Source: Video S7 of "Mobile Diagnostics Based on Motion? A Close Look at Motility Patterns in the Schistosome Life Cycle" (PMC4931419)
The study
The authors look at video recordings of different life stages of the parasitic blood fluke Schistosoma mansoni, and of two harmless model organisms, and ask whether patterns of movement, analysed by computer vision, could help diagnosis.

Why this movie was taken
It belongs to a set describing movements of adult worms kept outside the host. It concerns an adult female from experimentally infected mice, and the transport of an egg through her oviduct; the anterior end of the worm is of interest. Adult worms were kept in a nutrient solution of RPMI with red blood cells; it is not stated whether this applies to this clip. No fluorescent marker is reported for this clip. Single panel, digitized from VHS tape; microscope with 4x objective and Sony CCD-IRIS video camera, stated magnification 40x, 15.63 frames per second. No clock or scale bar is visible, and some frames of the file are repeats, so real elapsed time is uncertain. The paper does not identify the large dark band or the round dark objects.

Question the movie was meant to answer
What happens to an egg in the female worm, and how does the worm's body move meanwhile?

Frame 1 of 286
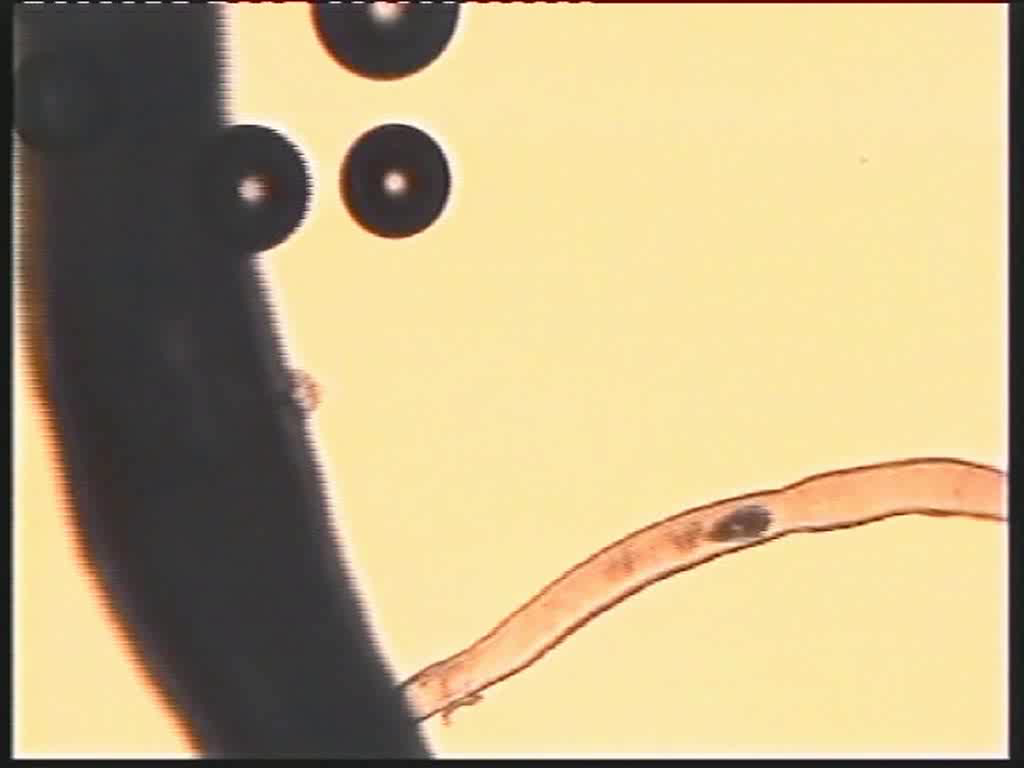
The system is an adult female *Schistosoma mansoni*, whose slender, translucent body wall surrounds both a blood-digesting gut and an egg-producing reproductive tract. In schistosomes generally, a fertilized oocyte joins about 20–30 vitelline cells (PMC6505934) in the ootype, where a cross-linked protein shell forms around them. The finished egg then travels forward to the genital pore behind the ventral sucker. Strictly, that last duct is the uterus, though the authors call it the oviduct. Circular and longitudinal muscles in the body wall shorten, stretch and bend the worm, and the mainly circular muscle of the uterus wall (PMC3542114) can squeeze its contents along. The movie asks how the egg travels and whether the body's own contractions accompany it.

At the start the female holds a single compact, dark oval that fills nearly half her width, most probably the egg, although its lateral spine is not resolved. Fainter granular patches trail from it toward the dark band and could be duct contents or gut pigment. Her body is gently arched and fairly even in calibre, with a mild narrowing just past the oval, on the side away from the band, so no strong contraction is evident. Close to the band she bears a small two-pronged flap on one side, possibly the ventral sucker. That would make this her front end, but the tip itself meets the band, so the egg's direction of travel is not yet settled. The band is unidentified, and the round objects are probably air bubbles.

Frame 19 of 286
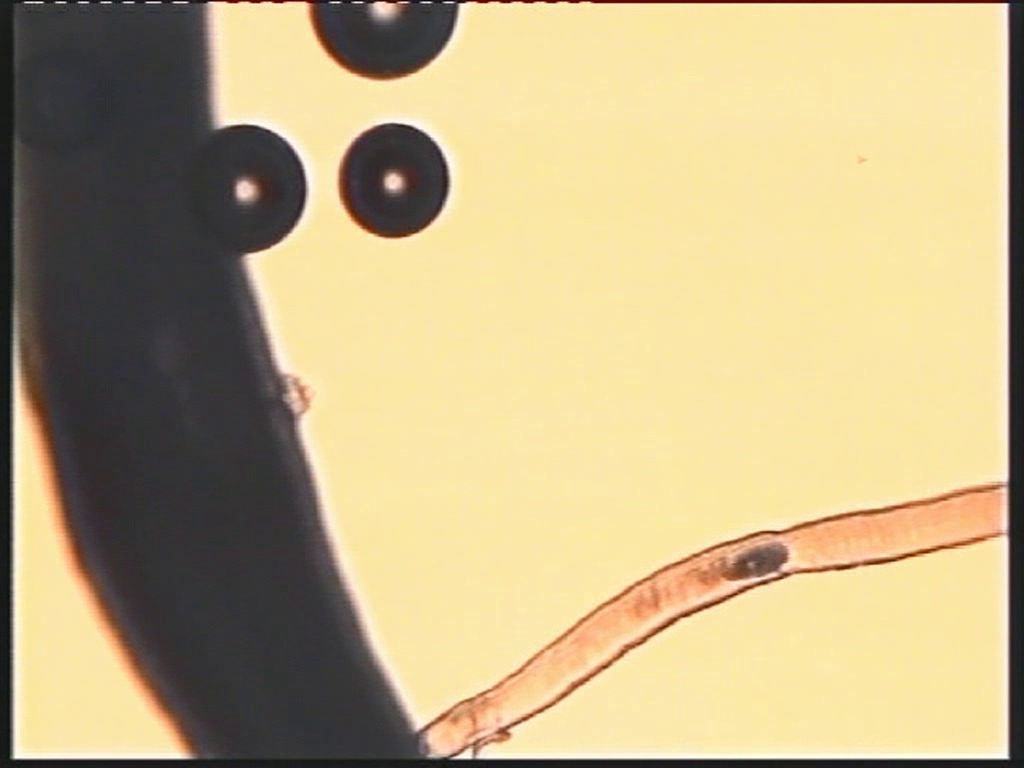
The female bends and shifts her body here, but the egg is mostly carried along with her rather than moving clearly through its duct. The arch beyond the egg flattens into a nearly straight stretch, leaving a shallow bend at the egg's far end, while the whole visible length drifts sideways. The bubbles barely move, so this is the worm's motion and not a stage shift. Unequal shortening of longitudinal muscle on her two sides would produce such a change, though a pull from her unseen parts could contribute.

The egg keeps nearly the same distance from the band, but its far end now sits closer against the mild narrowing, so a small advance is possible but unproven. Faint cross-striations show in the wall and in the patches beside the egg, perhaps wrinkles from longitudinal shortening; sharpness varies between frames, so this is tentative. No travelling squeeze is evident.

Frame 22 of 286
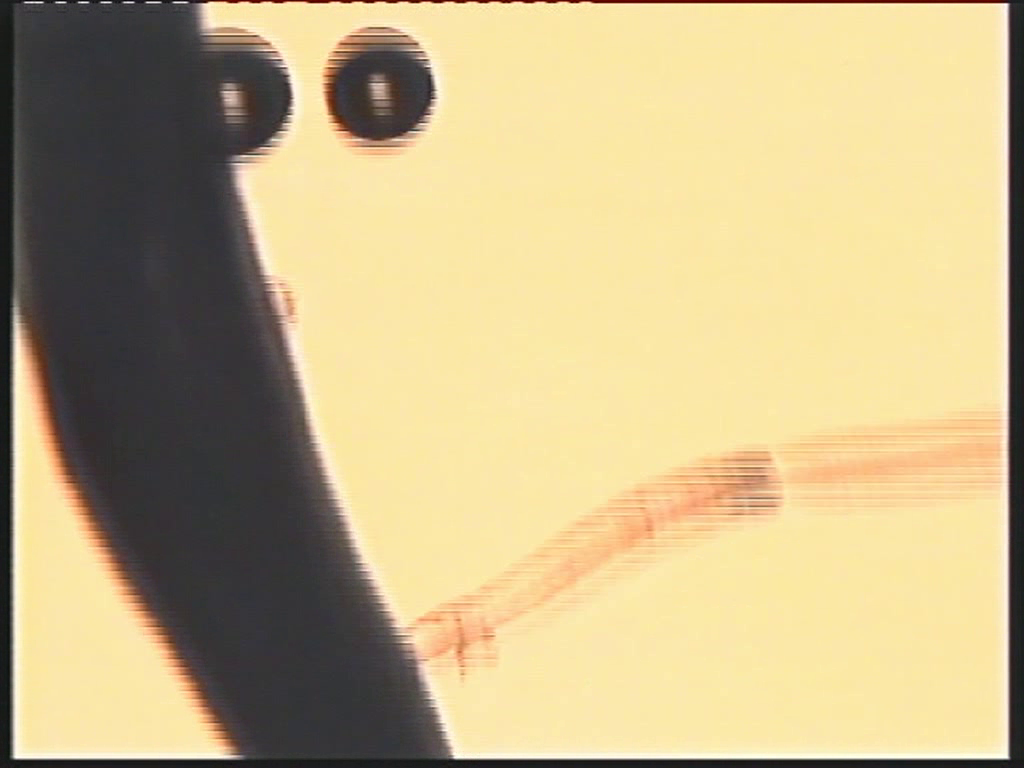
The worm does little that can be credited to her own muscles here: most of this displacement is the whole preparation being moved, probably to bring more of her into view. Bubbles, band and female all shift abruptly in the same direction, unlike the earlier drift in which the bubbles stayed nearly still.

The part of her body nearest the band keeps pace with the bubbles, but the stretch beyond the egg moves less, flattening her outline further. That stretch may be flexing actively, or it may simply lag because a slender, flexible body is dragged through fluid. The pronounced doubling of its edges, from motion between video fields, prevents a firm choice and also makes her calibre and any squeeze unreadable.

The egg stays in the same region of her body, at the bend beside the narrow stretch. Its blurred outline cannot support progress along the duct, so the possible small advance remains unproven.

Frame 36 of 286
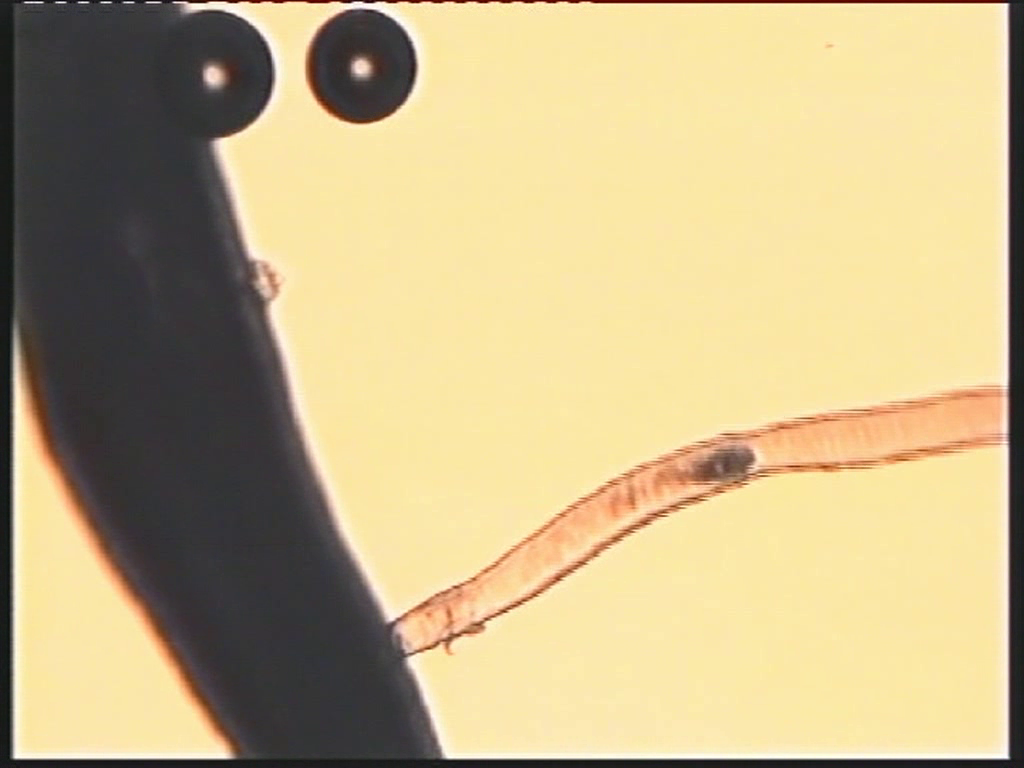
The female's front end is probably the one resting beside the band, which gives the egg a likely route. Now that her outline is sharp, she shows a rounded, pale tip with a small projection just behind it, as expected for an oral sucker followed by the ventral sucker. If so, the genital pore lies there, and the egg still has roughly five of its own lengths to travel. The earlier hint of an advance away from the band was then probably no real movement.

Her body behind the egg rocks sideways several times while the bubbles stay almost still, with smaller swings later, apart from one small shared shift when the preparation is nudged again. Alternating longitudinal contractions could cause this, but the quick, fading rhythm also suits fluid disturbed by moving the preparation. The egg rides with the bend and keeps its place along her body, with no travelling squeeze, so body movement here is not visibly moving it through the duct.

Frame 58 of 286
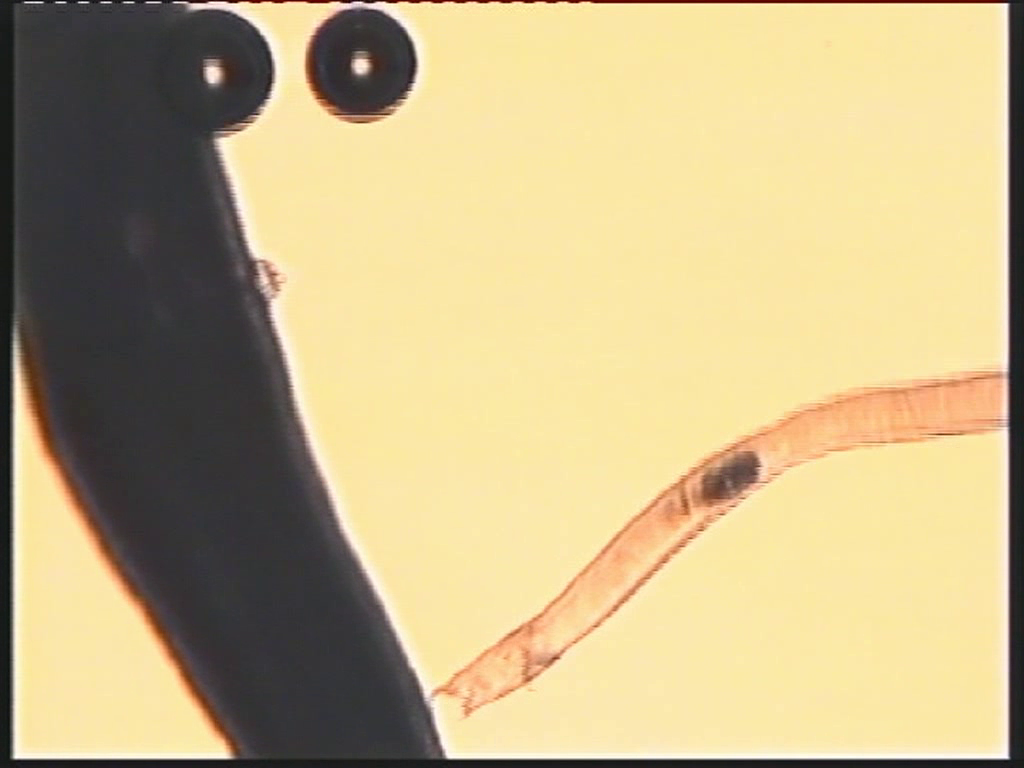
The egg probably begins to move forward through the duct here, while the female swings her front end sideways and draws it clear of the band. Its distance to the presumed ventral sucker, steady at first, shrinks in the second half of the interval by more than half an egg length. The stretch between keeps its width, so shortening of the forebody alone is not an easy explanation, although the wrinkle-like dark cross-bars ahead of the egg also close up and some shortening is possible.

Her tip now ends in two flared lips with a notch between them, as expected of a cup-shaped oral sucker seen edge-on, which supports the earlier guess about which way she faces. The projection behind it is probably the ventral sucker turned or flattened against her. The bubbles hold still and the swing builds late, after slower drifting, so uneven longitudinal contraction in the forebody is more likely than stage movement.

A narrowing just behind the egg deepens as the advance begins, to about three-quarters of her usual width, then eases during the swing. Circular muscle squeezing there could push the egg toward the genital pore, but a kink from bending would look similar, so the squeeze remains unproven.

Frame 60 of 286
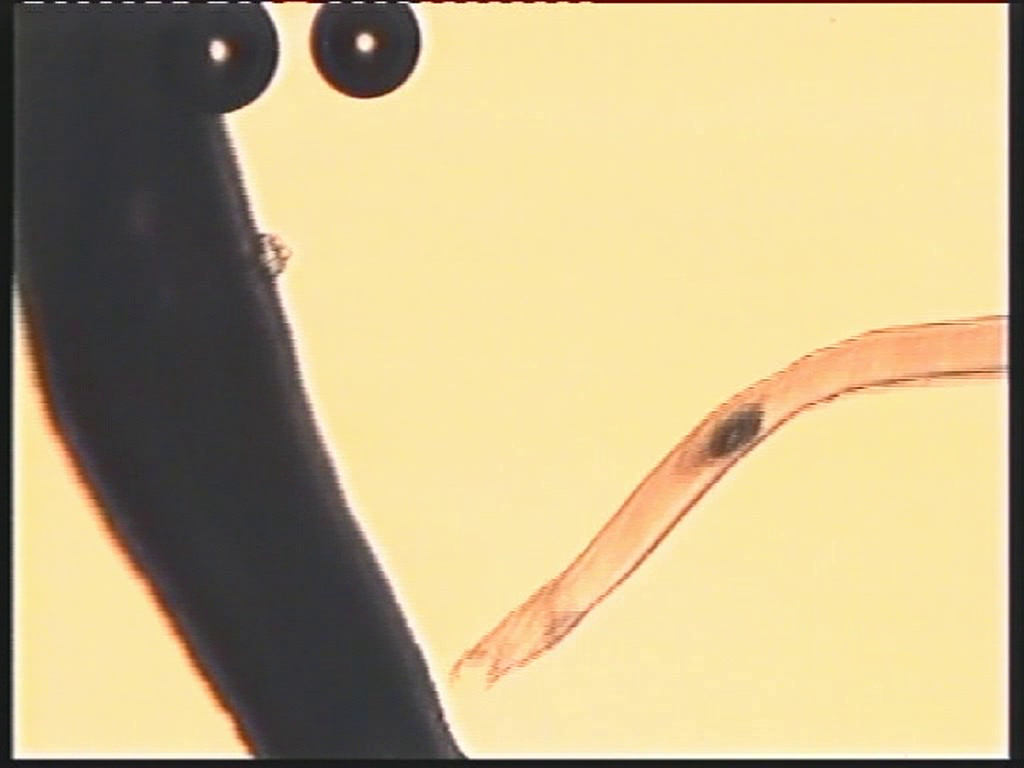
The female bends a little more sharply around the egg, but part of this movement is the whole preparation being shifted again, since bubbles and band move with her. Her body behind the egg travels farther than the bubbles in the same direction, and the forebody tilts more steeply. Simple drag should make a slender worm lag, so this overshoot fits one-sided shortening of longitudinal muscle, perhaps continuing her earlier swing. A surge of fluid or a pull from her unseen hind body could do the same, and the interval is too brief to choose.

The egg turns with her body axis and keeps nearly the same distance from the oral end. It lies at most slightly closer to the presumed ventral sucker, within measuring uncertainty. The dark cross-bars ahead of it fade into a smooth patch, which suggests either relaxed wrinkles or motion blur. The bend carries the egg without visible transport along the duct.

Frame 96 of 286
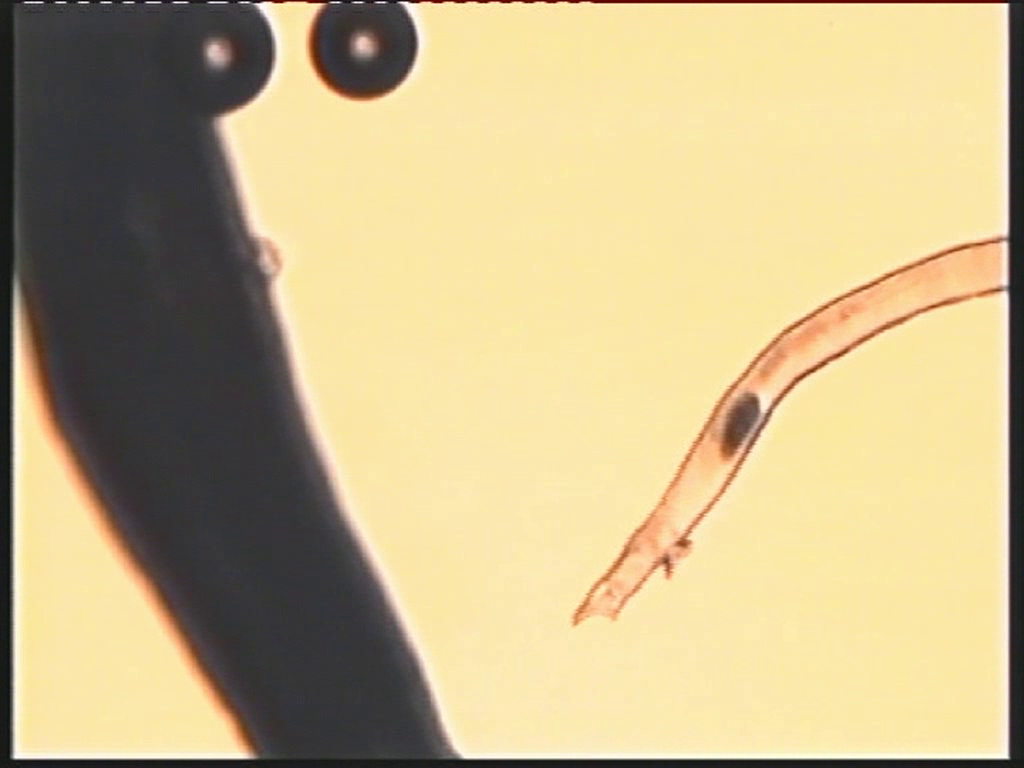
The egg moves steadily forward through the duct, much better evidence of transport separate from body bending. Its distance to the presumed ventral sucker falls by about half, from four egg lengths to about two, while the stretch from that sucker to the oral tip stays about the same length. Dark granules, first seen only ahead of the egg, appear just behind it and fall farther back, so the egg seems to pass them, though gut pigment could also shift backward on its own.

Longitudinal shortening of the forebody may contribute, since the front end draws back while the egg hardly moves in space. Yet her forebody slims slightly instead of thickening, the opposite of what strong shortening alone should do. Tilt could also foreshorten it, but the egg's own apparent length falls by only about a seventh, far too little to explain a halved distance.

The ventral projection now stands out sharply, strengthening its identification as the ventral sucker. The wall pinches in slightly behind the egg at the inside of the bend. In *S. mansoni*, rings of circular muscle surround an egg in the uterus during expulsion (PMC3542114), so such muscle may be pushing it, but no travelling squeeze is resolved.

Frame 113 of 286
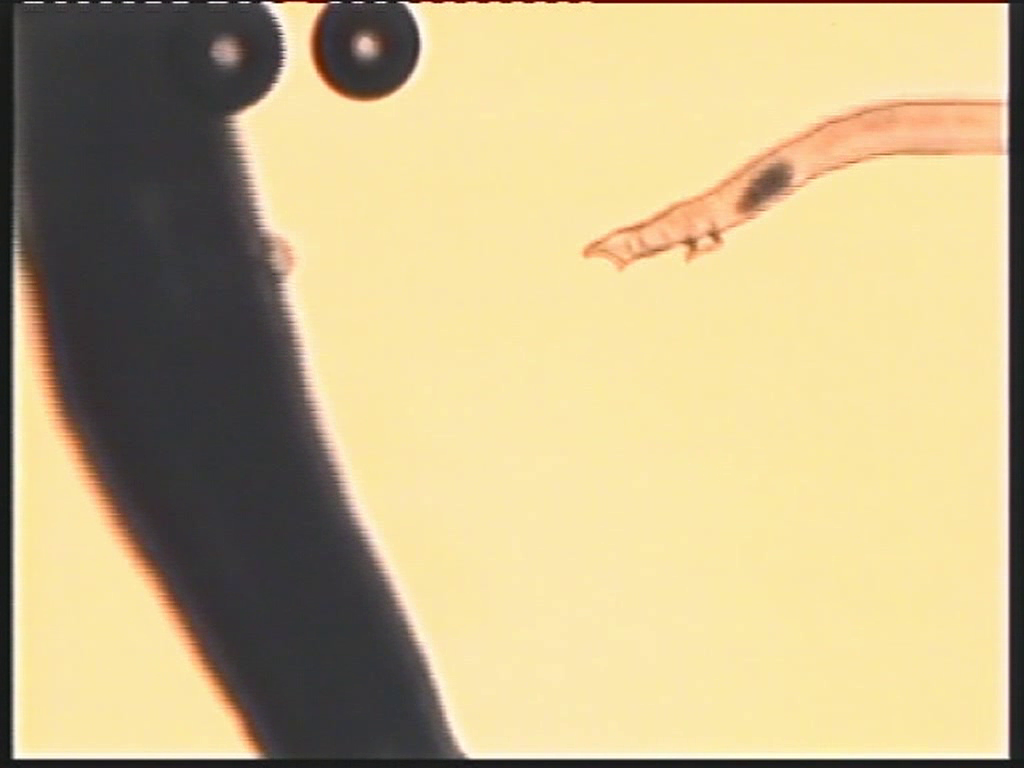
The egg is probably still being carried toward the genital pore while the female makes a large sideways swing of her front end. Its gap to the ventral sucker keeps shrinking, through the fast part of the swing and after it slows, and ends near one egg length. The stretch from ventral sucker to oral tip does not shorten, and the egg keeps its length, so overall foreshortening is unlikely.

Fine cross-wrinkles now show in the front end, so longitudinal muscle may also be shortening the forebody and drawing the sucker back toward the egg. Without obvious thickening there, passage along the duct remains the better explanation for much of the change, though no squeeze is resolved.

The bubbles stay nearly still, so the swing belongs to the worm, through one-sided longitudinal contraction or movement of her unseen hind body. The ventral sucker opens into two projecting rims, as expected of a muscular cup seen edge-on, and grips nothing.

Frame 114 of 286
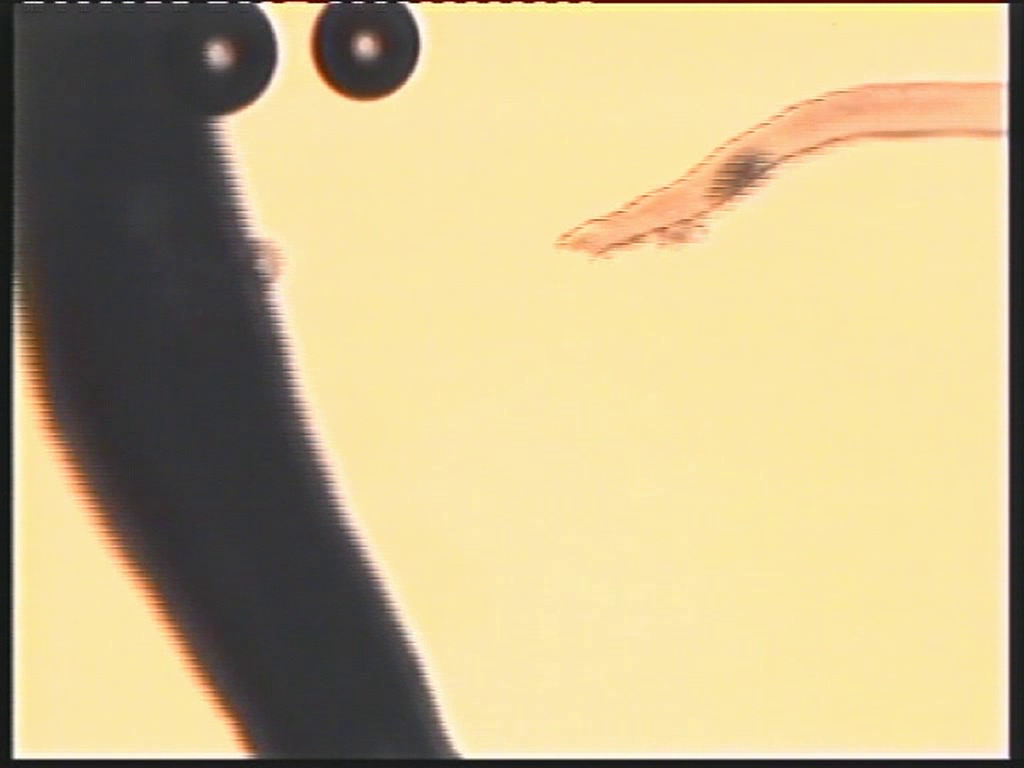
The egg and forebody are carried along together here, with no visible transport through the duct. The oral tip, ventral sucker and egg shift by almost the same amount in the same direction, so the egg stays about one of its own lengths from the sucker. That is expected over a single frame: the egg's earlier progress was slow, and this jump is fast enough to smear the sucker rims and cross-wrinkles.

The worm may not be driving this movement. The dark band and the bubble against it shift the same way by a smaller amount, while the neighbouring bubble stays put, so the whole stage is not moving. A disturbance of the band or fluid could carry her slender body, although her larger displacement and slightly greater lift behind the egg also allow active bending or a pull from her unseen hind body. Since that bubble may be stuck in place, earlier notes relied too heavily on still bubbles as proof of muscular swings.

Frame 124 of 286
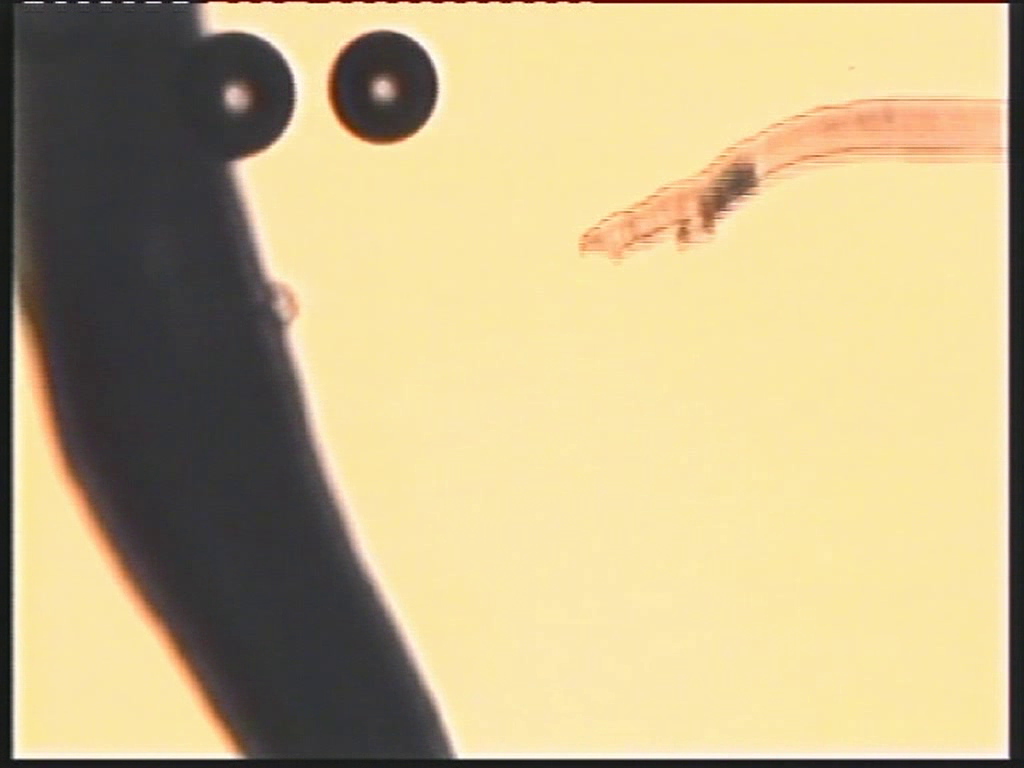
The egg has probably come up to the female's genital pore region, but she has not released it. Its narrower front end now reaches the ventral wall just behind the ventral sucker, closing most of the gap that was about one egg length; in schistosomes the pore opens there. The dark extension at that end could be the egg's tapering tip, or the sucker's rear rim overlapping it.

The approach is almost complete before the preparation is moved, in sharp views with the bubbles still, so neither the shift nor its motion blur created it. The stretch from oral tip to ventral sucker keeps its length and the forebody between sucker and egg does not clearly thicken, which favours continued passage along the duct, probably by muscle around it, although no squeeze is resolved. Band, bubbles and worm then shift together near the end. Her body lags the bubbles, as drag would predict, so this displacement is no evidence of active swinging.

